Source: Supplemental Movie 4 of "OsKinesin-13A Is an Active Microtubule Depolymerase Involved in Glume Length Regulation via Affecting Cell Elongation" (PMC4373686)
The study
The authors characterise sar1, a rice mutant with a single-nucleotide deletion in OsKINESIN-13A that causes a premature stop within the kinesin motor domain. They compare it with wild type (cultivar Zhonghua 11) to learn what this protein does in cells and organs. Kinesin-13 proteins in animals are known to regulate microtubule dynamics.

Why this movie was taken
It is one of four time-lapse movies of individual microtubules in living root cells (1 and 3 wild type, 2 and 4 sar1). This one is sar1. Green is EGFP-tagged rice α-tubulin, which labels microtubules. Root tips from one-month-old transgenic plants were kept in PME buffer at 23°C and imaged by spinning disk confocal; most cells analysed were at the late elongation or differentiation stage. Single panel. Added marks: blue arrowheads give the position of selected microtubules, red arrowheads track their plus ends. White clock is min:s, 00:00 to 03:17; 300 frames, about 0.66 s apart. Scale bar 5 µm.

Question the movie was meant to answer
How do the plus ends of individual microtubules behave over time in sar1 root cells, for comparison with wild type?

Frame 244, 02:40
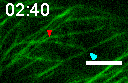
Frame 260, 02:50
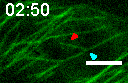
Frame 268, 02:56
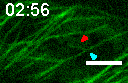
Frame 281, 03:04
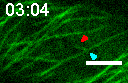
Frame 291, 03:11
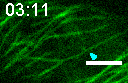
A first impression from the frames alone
The tracked microtubule is lost from the crossing backward while polymer in line with it beyond the bundle survives. Seen: the lower branch still meets the bundle at 02:42, a gap opens at 02:43, and its end then retreats toward the oblique strand. The curved link on the far side of the bundle remains traceable to at least about 03:11. A simple plus-end catastrophe of one continuous microtubule should remove the far part first. Established: katanin can sever plant microtubules at crossovers, and the new lagging plus end usually shrinks. Inference: severing is possible, with the new minus end of the surviving piece staying fairly stable. Otherwise the link is a second microtubule and the tracked end stopped within the bundle, which would change how its growth and pausing are scored.

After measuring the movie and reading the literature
Scored microtubule collapse is probably a mid-filament cut
In one rice root cell carrying a mutation in a microtubule-dismantling kinesin, a tracked microtubule appeared to grow through a bundle and then lost its near part back from the crossing while polymer beyond stayed, so it was probably cut there rather than collapsing from its tip as the paper's figure marks it.

Two things could not be tested here: whether one microtubule really runs unbroken through the bundle, and what made the break. The claim is therefore limited to one event in one sar1 cell.

Cortical microtubules usually disappear from their growing tips. They can also be cut where they cross, after which the piece behind the cut shrinks and the piece ahead may survive (established). 

The observation holds. The branch from the oblique strand reaches the bundle until about 02:41. Loss begins just inside the near edge of the bundle, and the branch then retreats to its anchor at 15.3 um/min. The curved link beyond does not fade with it: its largest drop over frames 200-288 is -3.8, although one microtubule's worth of loss, added to the data, is recovered as -26. Nor does a retreating front cross the bundle interior: s=50-58 changes by -4 to +9, where an added loss reads -23 to -36. Drift and brightness changes are too small to matter. A tip-first collapse of one continuous microtubule is therefore very unlikely.

That leaves a cut, or a separate microtubule beyond the bundle. Growth favours a cut: the speed is 2.45 um/min before and 2.57 after the bundle, and the emergence at frame 116 agrees with the prediction of 114.6, though the 95% range is wide, 102-135. Several results count against certainty. The order of loss would fit a tip stalled at the bundle edge. Equal brightness of link and branch depends on the background used. The part inside the bundle vanishes later in one step. The authors' arrow is back at the bundle before the gap opens. I put a cut at about 0.75 and a second microtubule at about 0.2.

Across the four movies, two tracked microtubules lose polymer, one sar1 and one WT. In both, the anchor-side part goes while tip-side polymer survives; in WT Movie 3 that survivor then shrinks tip-first through another crossing, which shows that the method reads ordinary collapse. Movies 1 and 2 show growth only. The behaviour is thus not shown to be specific to sar1.

Fig 6D plots this retreat and marks it as a catastrophe, with polymer beyond the bundle still visible. The passages found in the text and supplement do not mention severing. Crossover severing is already known in maize and Arabidopsis. What is new is one probable case in a rice kinesin-13A mutant cell, and the caution that a cut can be scored as a catastrophe.

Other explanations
(a) The link is a second microtubule and the tracked plus end stopped in the bundle: about 0.2. For: bundle polymer is unresolved; loss order fits a tip at s about 47; the arrow at 243. Against: no loss front at s=50-58, so the hidden tip would have to have stalled at the very edge (s about 46-48), and another tip would have to emerge in line at similar speed. 
(b) Tip-first catastrophe of one continuous microtubule: <0.03; no loss in the link, with an added loss recovered, and WT Movie 3 shows that true tip-first loss through a crossing is readable. 
(c) Two microtubules in the link and one lost: about 0.02; no one-unit drop. 
(d) Focus, drift, brightness or splicing: <0.01. 
(e) Strain or light-induced breakage instead of an enzyme: inside the cut reading, untested.

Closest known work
Nearest opened: PMC13194689, maize; crossover severing scored by depolymerisation starting at a crossover, reduced in katanin p60 mutants. Same kind of event in a cereal; differs in species and gene. 
PMC10095862 (opened), review: katanin severs the crossing microtubule, lagging halves mostly depolymerise from the new plus end; bundles may be poor substrates, which speaks somewhat against a cut at a bundle. 
PMC5443160 (opened): Arabidopsis petiole; crossover severing in Col-0, none in ktn1-2. 
Abstract only: PMC10756542 (SPIRAL2 limits dynamics of new minus ends), PMC4169273 (AtKIN13A). 
Left as new: single probable examples in rice root cells, one in a kinesin-13A mutant, and the fact that the paper's illustrated sar1 catastrophe is one of them. None found in print in 9 searches.

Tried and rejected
Tip-first loss in the link, and one-unit loss from a double link: not seen, with added losses recovered. Hidden front deeper in the bundle (s=50-58): not seen, same test. My earlier claim that emergence matched within about 2 frames: withdrawn as a precision claim (95% range 102-135). First path traces in Movies 1 and 2 missed the microtubule and were redone; first traces in Movie 3 mixed two parallel microtubules and were replaced. Step fits at s=73-74.5 (growth) lie on other polymer and were left out of the growth fit. A minus-end rate from the in-bundle loss was rejected because the loss is abrupt. Severing frequency cannot be compared from one event per genotype.

